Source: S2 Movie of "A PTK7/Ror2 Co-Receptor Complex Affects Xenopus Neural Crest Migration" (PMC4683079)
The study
The authors examine PTK7, a transmembrane pseudokinase linked to Wnt/planar cell polarity signalling, and the Wnt receptor Ror2 in Xenopus neural crest cells. They use morpholino (MO) knockdown, explant culture, live imaging and protein-interaction tests.

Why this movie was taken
It is a high-magnification view of individual cells in explants, accompanying lower-magnification movies of whole explants. Left panel: explant from an embryo injected with control MO (Co MO). Right panel: explant from an embryo injected with PTK7 MO, to reduce PTK7 protein. Both express membrane-targeted GFP (green, cell outlines) and H2B-mCherry (red, nuclei). Embryos were injected in one blastomere at the two-cell stage; cranial neural crest was explanted at stage 17 onto fibronectin and cultured for 1.5 h before imaging. Spinning disk microscopy, 63x objective, one image every 30 s; the printed clock runs from 0 to about 1 h 37 min. Scale bar 10 µm.

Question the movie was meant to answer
How do the shape, cell surface and movement of neural crest cells compare between control and PTK7 MO explants over time?

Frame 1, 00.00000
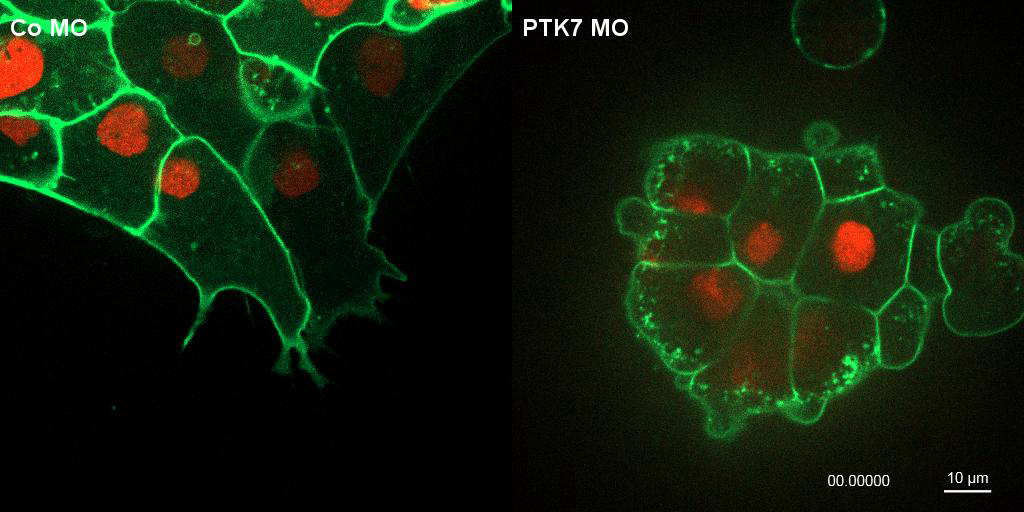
Cranial neural crest cells leave the neural fold border and migrate as a loosely joined group. On fibronectin, integrin adhesions normally let them flatten, edge cells push out actin-driven protrusions, and contact between neighbours restrains protrusion there, biasing it toward free space. Wnt/planar cell polarity signalling, in which PTK7 and Ror2 act, is known from other work to help set this polarity, largely through Rho-family GTPases. The experiment asks what happens to cell shape, surface and movement when PTK7 is depleted.

The control cells have already spread: membrane-GFP outlines broad, thin cells joined by continuous contacts, with spiky and branched protrusions confined to the free edge. Smooth concave margins between the protruding points suggest a cortex under tension, suspended between adhesion sites.

The PTK7-depleted cells instead sit in a compact, rounded cluster. They still hold together along smooth contacts, so cell-cell adhesion is not simply lost, but their outer surfaces bear rounded, bleb-like bulges and no flat lamellae. Membrane-GFP puncta crowd beneath those free surfaces, possibly endocytic vesicles or folded membrane. Weak substrate adhesion or excess cortical contractility could each explain this state; one frame cannot separate them, nor show whether the bulges are active.

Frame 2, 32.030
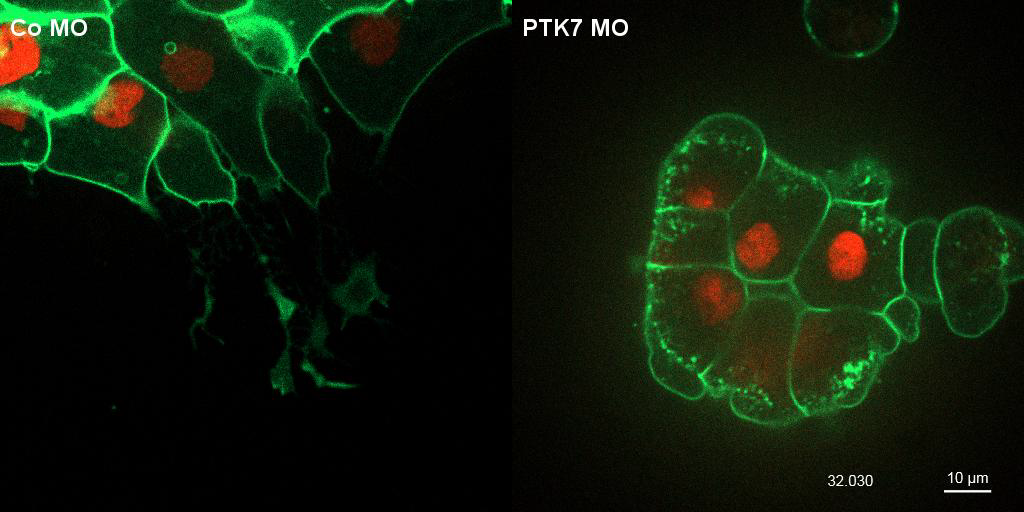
The control front cells have pulled their bodies back toward the explant by roughly 20–35 µm within about 30 s while leaving their old attachments behind. Faint membrane-GFP threads and brighter flattened patches remain where their protrusions had been, resembling retraction fibres and adherent remnants. Recoil this fast suggests that stored actomyosin tension was released all at once, faster than the fibronectin adhesions could let go. The front cells' nuclei are blurred or lost, perhaps because the shrinking bodies thickened and lifted them from the optical plane. Gaps have opened between some front cells, though contacts behind them persist, so spreading here is reversible.

The PTK7-depleted cluster keeps nearly the same cell arrangement and nuclear positions, with no lamellae or net advance. Its surface is active, however: small bulges have disappeared or changed, and broad, smooth ones now stand elsewhere. Several are largely clear, with puncta lined up at their base, as expected if membrane detached from a cortex that holds vesicles back. This supports pressure-driven blebbing, but does not separate excess contractility from weak membrane–cortex or substrate attachment.

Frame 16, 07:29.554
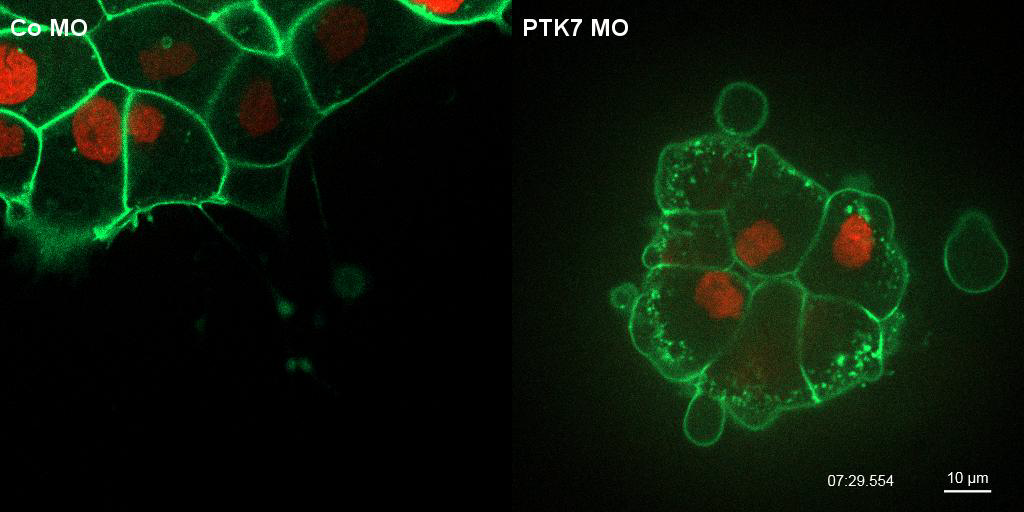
The control front is reorganising its protrusions. Its cells keep shortening until about 3 min, one crumpling into a small, ruffled tip, then hold a compact edge. One front cell spreads a new, thin lamella away from the old remnants; by 6.5 min it ends in long spikes, and by 7.5 min it has partly pulled back. This suggests that retraction released the cells to protrude in another direction, probably through renewed actin polymerisation. Front nuclei reappear as the remnants blur after 3 min, so the optical plane probably rose; this supports nuclei having been out of focus and means remnant fading and gap closure need not be real.

The PTK7-depleted cells continue blebbing without advancing. Rounded, mostly clear bulges appear and vanish within one to two minutes around the cluster, some now on narrow necks, while puncta stay in the cell bodies and neighbours remain joined. Such turnover strengthens the case for active blebbing, driven by pressure and then cortex reassembly, but still does not identify its cause.

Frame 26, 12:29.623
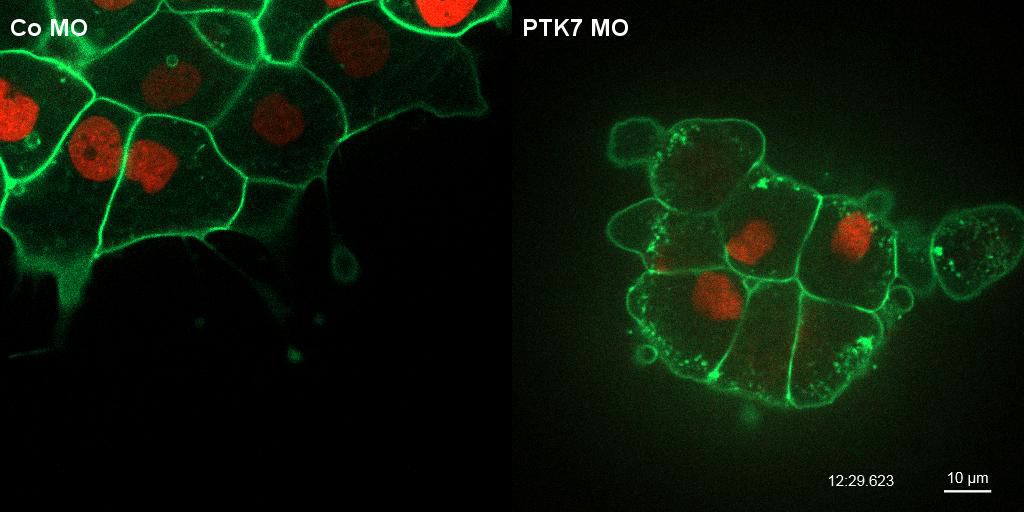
The control cells have switched from retraction back to advance. One front cell spreads a thin lamella into open space from about 9 min, while another sends out short-lived, changing protrusions before forming a tapered, spiked foot. The crumpled tip smooths by about 9 min, and the free margin beside it becomes a clean concave arc, as if tension were again held between anchored points. Front nuclei move forward roughly 4–9 µm while several old remnants stay put, so this is real translocation, not drift. Contacts persist, so the cells move together, probably by coupling actin-driven extension to new fibronectin adhesions.

The PTK7-depleted cells keep blebbing, but their clearest nuclei shift by only about 2 µm or less: surface activity is not becoming traction. One outer cell blebs repeatedly at the same corner: a clear bleb stands at 10 min, is gone 30 s later, returns at 11 min, collapses by 12 min and stands again at 12.5 min, while a band of puncta marks the cortex it left. That site is reused about once a minute. A puncta-filled body beside the cluster, recognisable by one large bright vesicle, moves in and out of focus. It carried faint H2B signal in the first minutes, so it is probably another blebbing cell.

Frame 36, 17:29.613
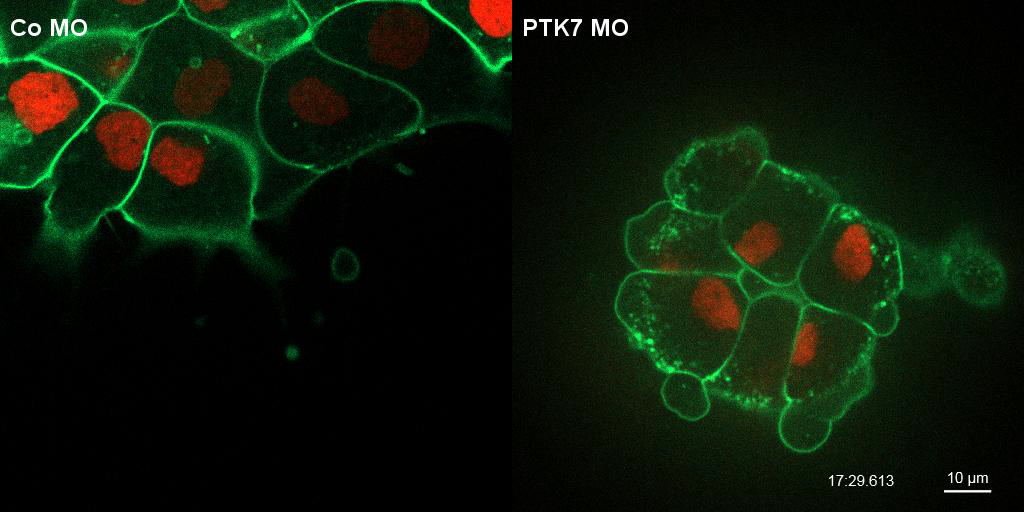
The control sheet is now moving mainly along its margin, in the direction of the newest lamella. Its nuclei travel about 6–10 µm that way while the old remnants stay put, but the front pair covers most of this in a single 30 s step at about 16 min, more like release of stored tension than steady crawling. Locally, extension and retraction alternate: one front cell spreads a thin brim by 15 min, then at that step its neighbour pulls in its spiked foot and a cleft opens between them, before their fronts widen again and partly close it. The thread tying one front cell to a remnant disappears, probably as it snaps. Unequal tension and adhesion release could unzip the front of a contact this way, while the contact behind holds and lets the cells move together.

The PTK7-depleted cluster stays in place, though two clear blebs enlarge along one side within about a minute, one reaching roughly 10 µm. Bulk extension of membrane thus remains possible without net advance. The outlying body swells and shrinks or changes focus, and clear lobes sometimes bridge it to the cluster. A space widens between the central cells, either a real gap or another cell portion entering focus.

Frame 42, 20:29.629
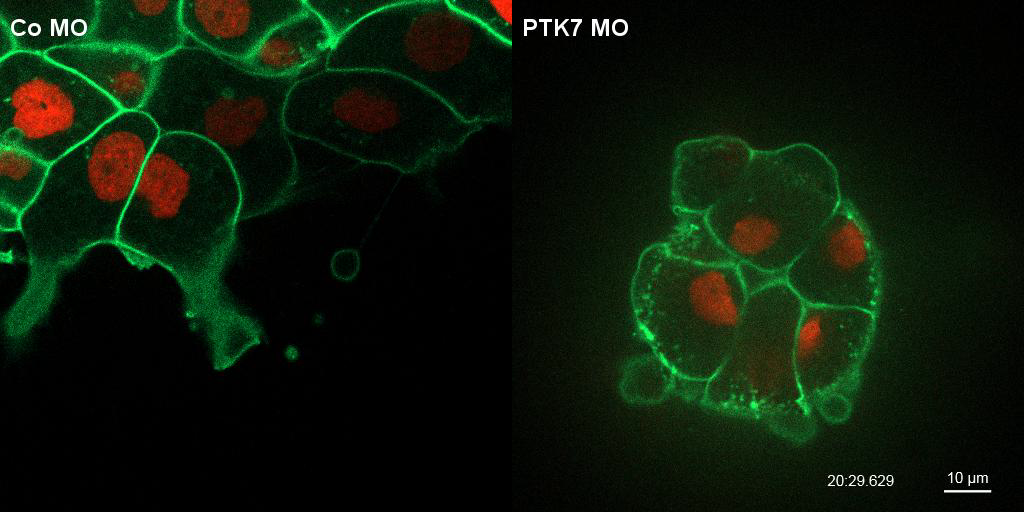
The control front cells now concentrate protrusion into single leading processes. Their broad, spiky brims collapse sideways while one front cell pushes out a lobe from 18.5 min that lengthens until 20 min, and its neighbour extends a fainter one. Between them the cleft closes and the margin becomes a smooth concave arc, as if contractile cortex were suspended between two new adhesive feet. Their nuclei follow by a few µm until 20 min, suggesting traction. By 20.5 min the feet are sharp-edged, and within that last 30 s these two nuclei jump 4–6 µm away from those farther along the margin, which shift 3–7 µm the opposite way; remnants stay put. A sudden release of tension between the two groups could do this; a small focus change may add to it.

The PTK7-depleted cells keep blebbing with the clearest nuclei within about 2 µm. At the outlying body's place a clear oval nearly 20 µm long stands at 18 min, only small outlines near the cluster remain 30 s later, and then nothing is in the plane. Because that body earlier carried H2B signal, the oval is more likely a bleb of a neighbouring cell lying mostly out of plane than a giant bleb of the cluster. The central space narrows again, so it was not lasting separation.

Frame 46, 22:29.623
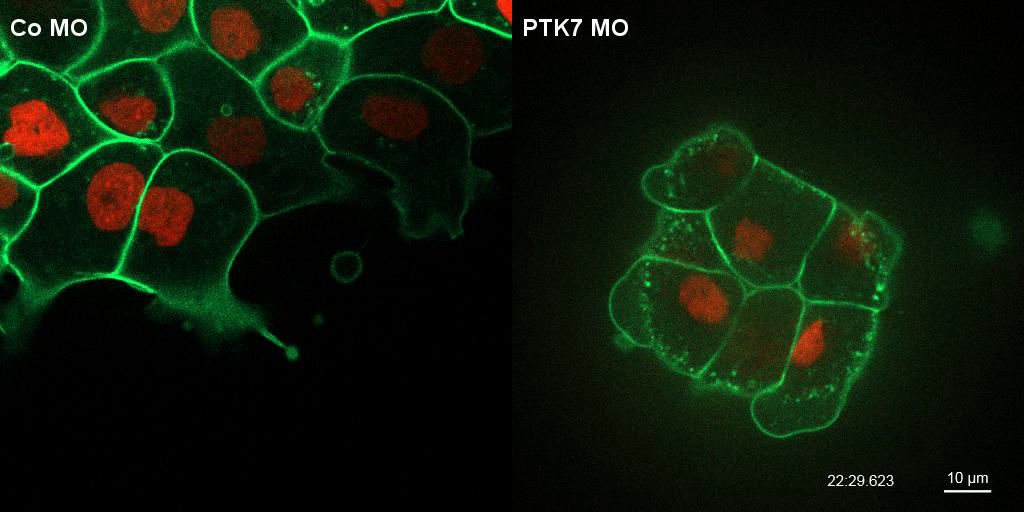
The control front cells are now pulling their bodies up to their leading feet. The nuclei of the front pair and the concave margin between them advance about 6 µm while the feet shorten and old remnants stay put, as expected if actomyosin contraction acts against substrate adhesions. One foot ends in a clear, rounded bulge at 21 min that is gone by 21.5 min; this looks like a bleb, so blebbing is not exclusive to PTK7 depletion. That foot then narrows to a thread reaching an old remnant. Farther along the margin, another cell extends a spiky lamella by more than 10 µm from about 21.5 min, as an open cleft forms beside it: protrusive effort has shifted between cells.

The PTK7-depleted cells still bleb, with nuclei shifting about 3 µm or less. At one corner a bleb grows, is absent at 21.5 min, then returns larger, with puncta left at its base; a locally weak membrane–cortex attachment could favour such reuse.

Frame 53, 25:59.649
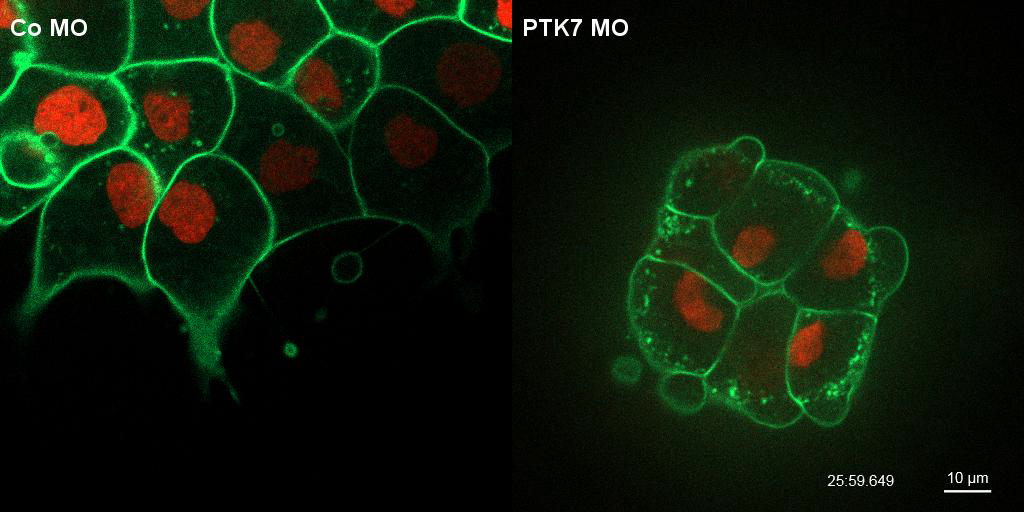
The control front cells have turned their shared broad brim into two tapered feet, with one long anchored concave arc between them. The thread to the old remnant is lost by 23 min, probably through snapping or release, and one foot ends as a narrow, split spike. Farther along the margin, the spiky lamella thins to a single foot by 24 min and then withdraws, as the cleft beside it closes into a continuous contact. Most nuclei travel 4–8 µm along the margin, one about 13 µm, past stationary remnants, so the sheet still translocates while its protrusions turn over. Part of this comes as a jump in the last 30 s, when contacts thicken and a ring-like outline appears behind the front; a focus shift may contribute.

The PTK7-depleted cells keep their nuclei within about 3 µm while blebs repeatedly return at the same two corners within a minute or two, supporting locally reusable weak sites. Puncta line the flattened surface once blebs withdraw, consistent with cortex reforming beneath it.

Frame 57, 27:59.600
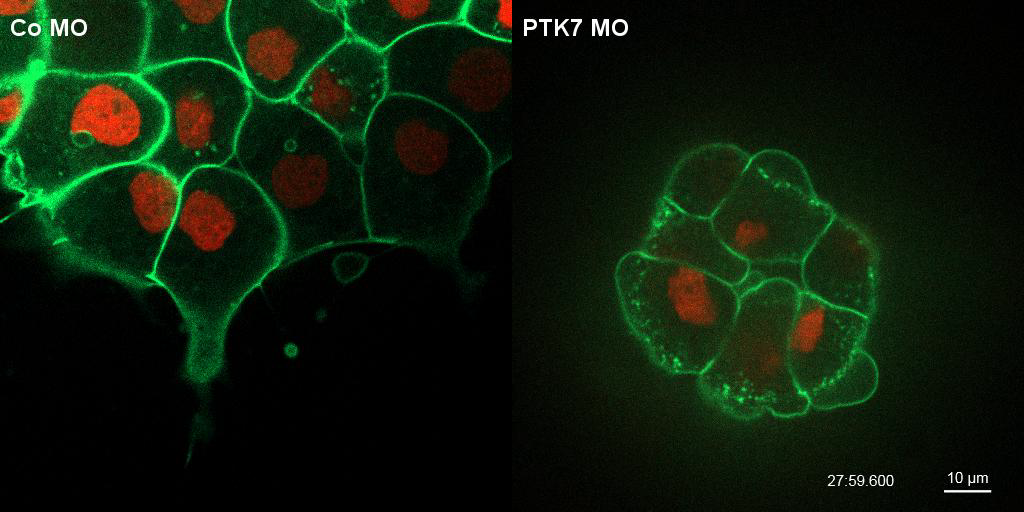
The control sheet keeps translocating along its margin as its front concentrates anchorage on one foot. The side foot pulls in from about 27 min, so the long concave arc flattens into a sloping edge, as expected when one of its two anchors releases. The remaining foot narrows and sends a faint, thin extension more than 10 µm ahead, probably new protrusion. Nuclei on the trailing side travel about 5–8 µm past the stationary remnants, but those farther ahead only 2–4 µm, so followers are crowding toward slower leaders. The ring-like outline shrinks to a blur and vanishes, suggesting a domed membrane leaving focus. Beside it, a ragged edge and taut thread appear by 28 min, probably from local retraction.

The PTK7-depleted cells still bleb without spreading, their visible nuclei shifting about 3 µm or less. A clear bleb nearly 15 µm wide appears at 26.5 min and is gone 30 s later; another stands nearby by 28 min. One nucleus fades, probably by leaving focus.

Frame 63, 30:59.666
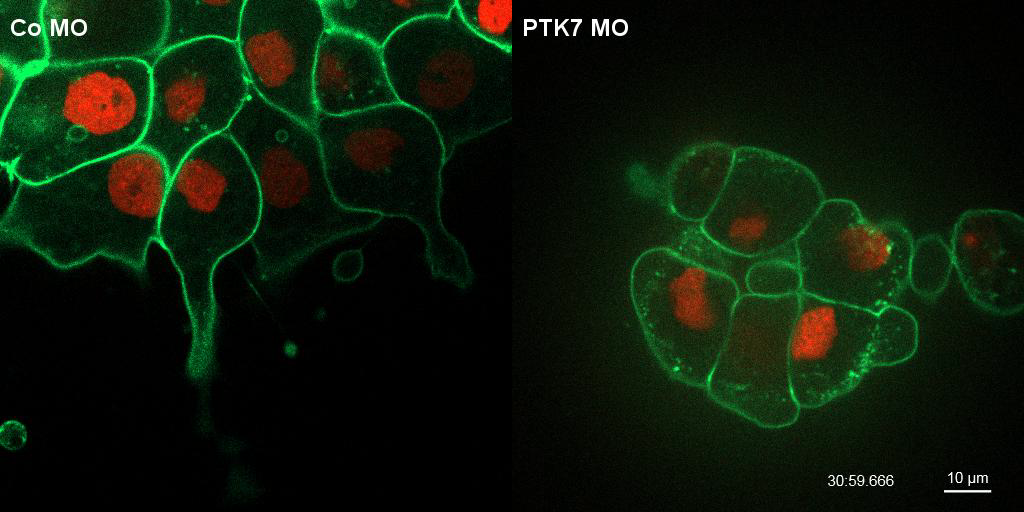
The control front cells pull their bodies back against a held foot while that foot still probes forward. The front pair's nuclei retreat about 5–8 µm while remnants and the foot's main part stay almost put, so the foot stretches into a narrow stalk and a thread is left beneath a neighbouring contact; meanwhile its faint far end creeps about 8 µm farther out. Contraction probably wins over the cell body while the fibronectin anchor holds and thin protrusion continues beyond it. Nuclei farther along the margin shift up to about 10 µm toward this pair, and the cell there shows a foot with a rounded tip by 30 min. That foot may be new, or an existing anchor exposed as the body moves away. The other front cell keeps a broad, scalloped brim.

The PTK7-depleted cluster keeps blebbing at changing sites, its clearest nuclei within about 2 µm. Where the outlying body lay, a body comes into view from 29.5 min and shows a bright nucleus by 30 min, confirming a neighbouring cell; by 31 min a clear oval, probably a bleb, lies between it and the cluster. Between the central cells, a closed, clear outline appears, vanishes and returns within a minute or so, suggesting that the earlier "space" was at least sometimes an inward bleb.

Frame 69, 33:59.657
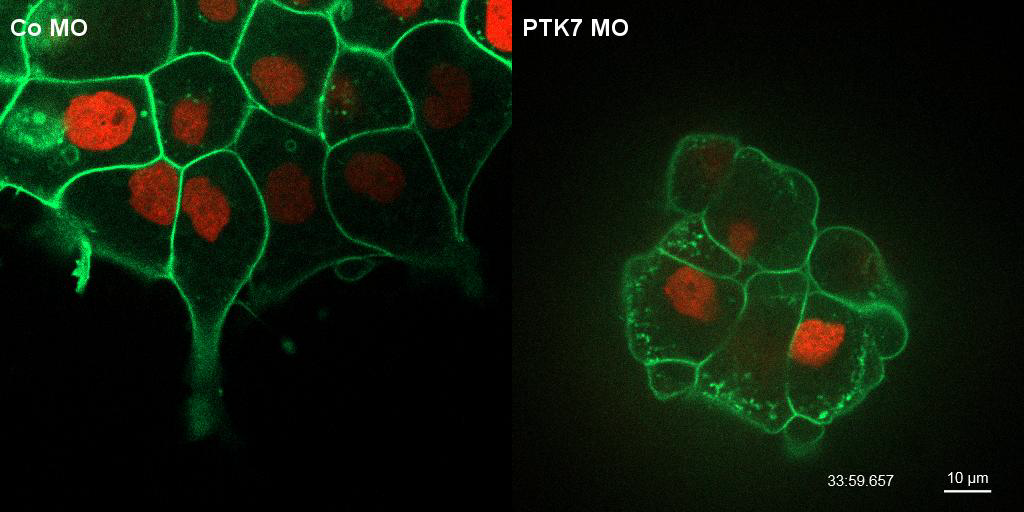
The control sheet has switched from pulling back to moving toward its long foot. The foot's faint far end draws in by about 15 µm from 31.5 to 34 min, while its nearer part refills and its base broadens, and nuclei through the sheet follow by about 4–6 µm past the stationary remnants. This fits traction on an anchor part-way along the foot, with the thin leading end withdrawn rather than extended. The neighbouring front cell loses its side brim: it narrows to a rounded lobe by 33 min that is gone by 34 min, exposing the brighter cell behind to free space. A bright, serrated flap hangs from the front cell's own margin from 33.5 min, just where the lobe disappears, so it is probably collapsing brim membrane folded on itself, not a new protrusion.

The PTK7-depleted cells still keep their clearest nuclei within about 2 µm, one reaching 3.5 µm. At 33 min an open cleft parts the upper cells from those below, the first clear break in the compact outline. Two clear blebs stand side by side at 33.5 min over a dense row of puncta; 30 s later only a small bulge remains, again consistent with rapid cortex recovery. The outlying nucleated cell disappears, by leaving focus or the field.

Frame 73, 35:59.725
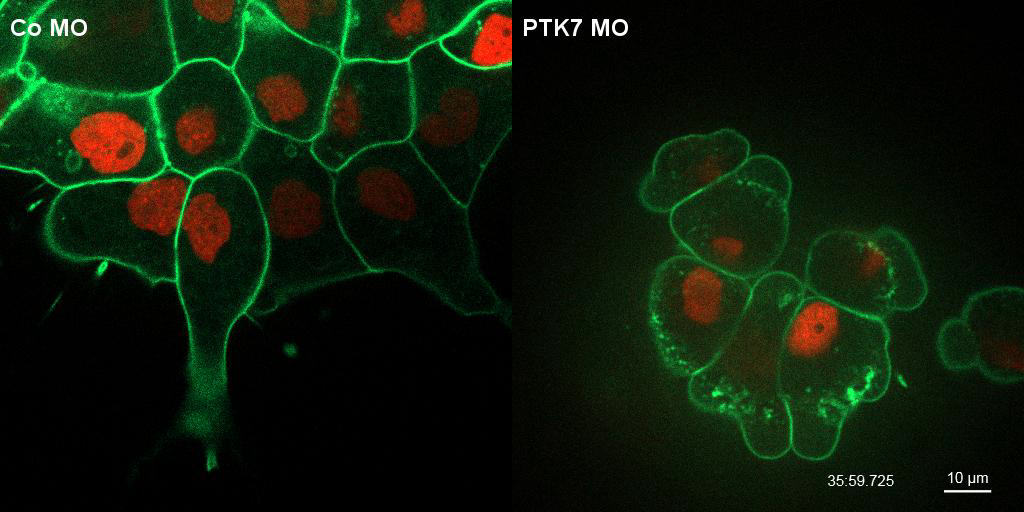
The control front cell beside the long foot finishes withdrawing its side attachment. Its serrated flap condenses to a wedge by 35 min, thins to threads by 35.5 min and is left as isolated bright remnants by 36 min, while its margin recoils into a smooth, rounded lobe. Contraction probably overcame the last adhesions, and membrane stayed behind on the fibronectin. The long foot stays anchored, its base broadens and its tip puts out fine spikes, as nuclei advance about 3–5 µm past a nearly fixed remnant. Farther along, another cell spreads its brim into a pointed corner.

The PTK7-depleted cluster looks looser, with deep notches between outer cells, though contacts persist and a focus change may contribute. Two blebs extend side by side to about 10 µm, puncta staying at their bases, yet clear nuclei shift only about 2–5 µm without common direction. The outlying nucleated cell returns bearing its own bleb, so cells beside the cluster bleb too.

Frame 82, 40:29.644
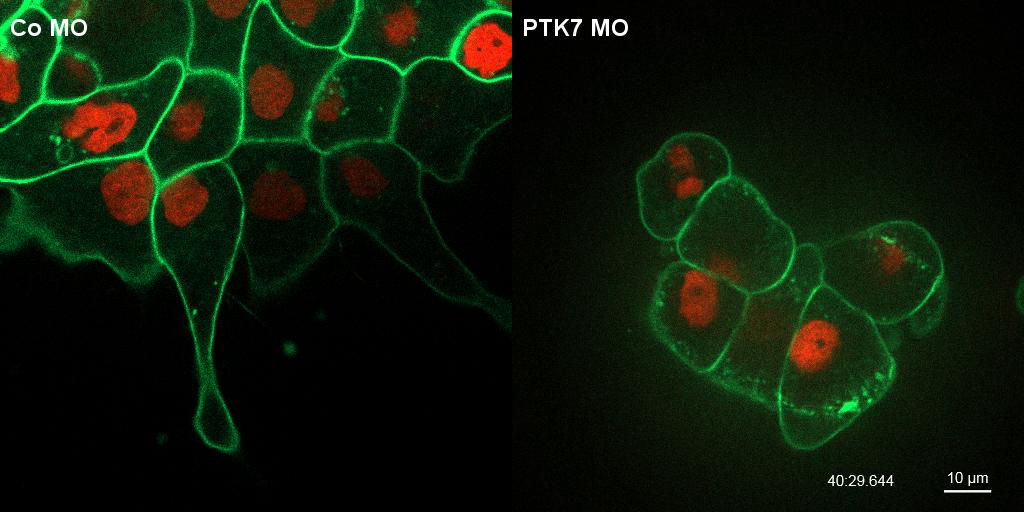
The control sheet has re-spread its free edge, then shifted bodily rearward and along the margin. The front cell that withdrew from its side remnants puts out a broad brim again by 37 min; a spike briefly spans the former remnants, so cells can reuse recently abandoned ground. Its neighbour's long foot narrows to a stalk, bends aside and reaches forward by 38 min, then swings back with a bulbous tip, as if a new anchor failed. After 39 min the front nuclei move about 5–7 µm past the fixed remnant, while the shared brim farther along splits into a short lobe and a long tapered foot. Contraction probably overcame weaker adhesions there; a focus shift near 40 min exaggerates the loss. One nucleus behind the front becomes deeply grooved, possibly by compression.

The PTK7-depleted cells still turn over blebs around the cluster within 30–60 s, ending with one about 17 µm wide over a line of puncta. Clear nuclei shift up to 5 µm in different directions, more like cells being jostled than migrating. Contacts persist and several notches have closed, so the loosening was at least partly transient.

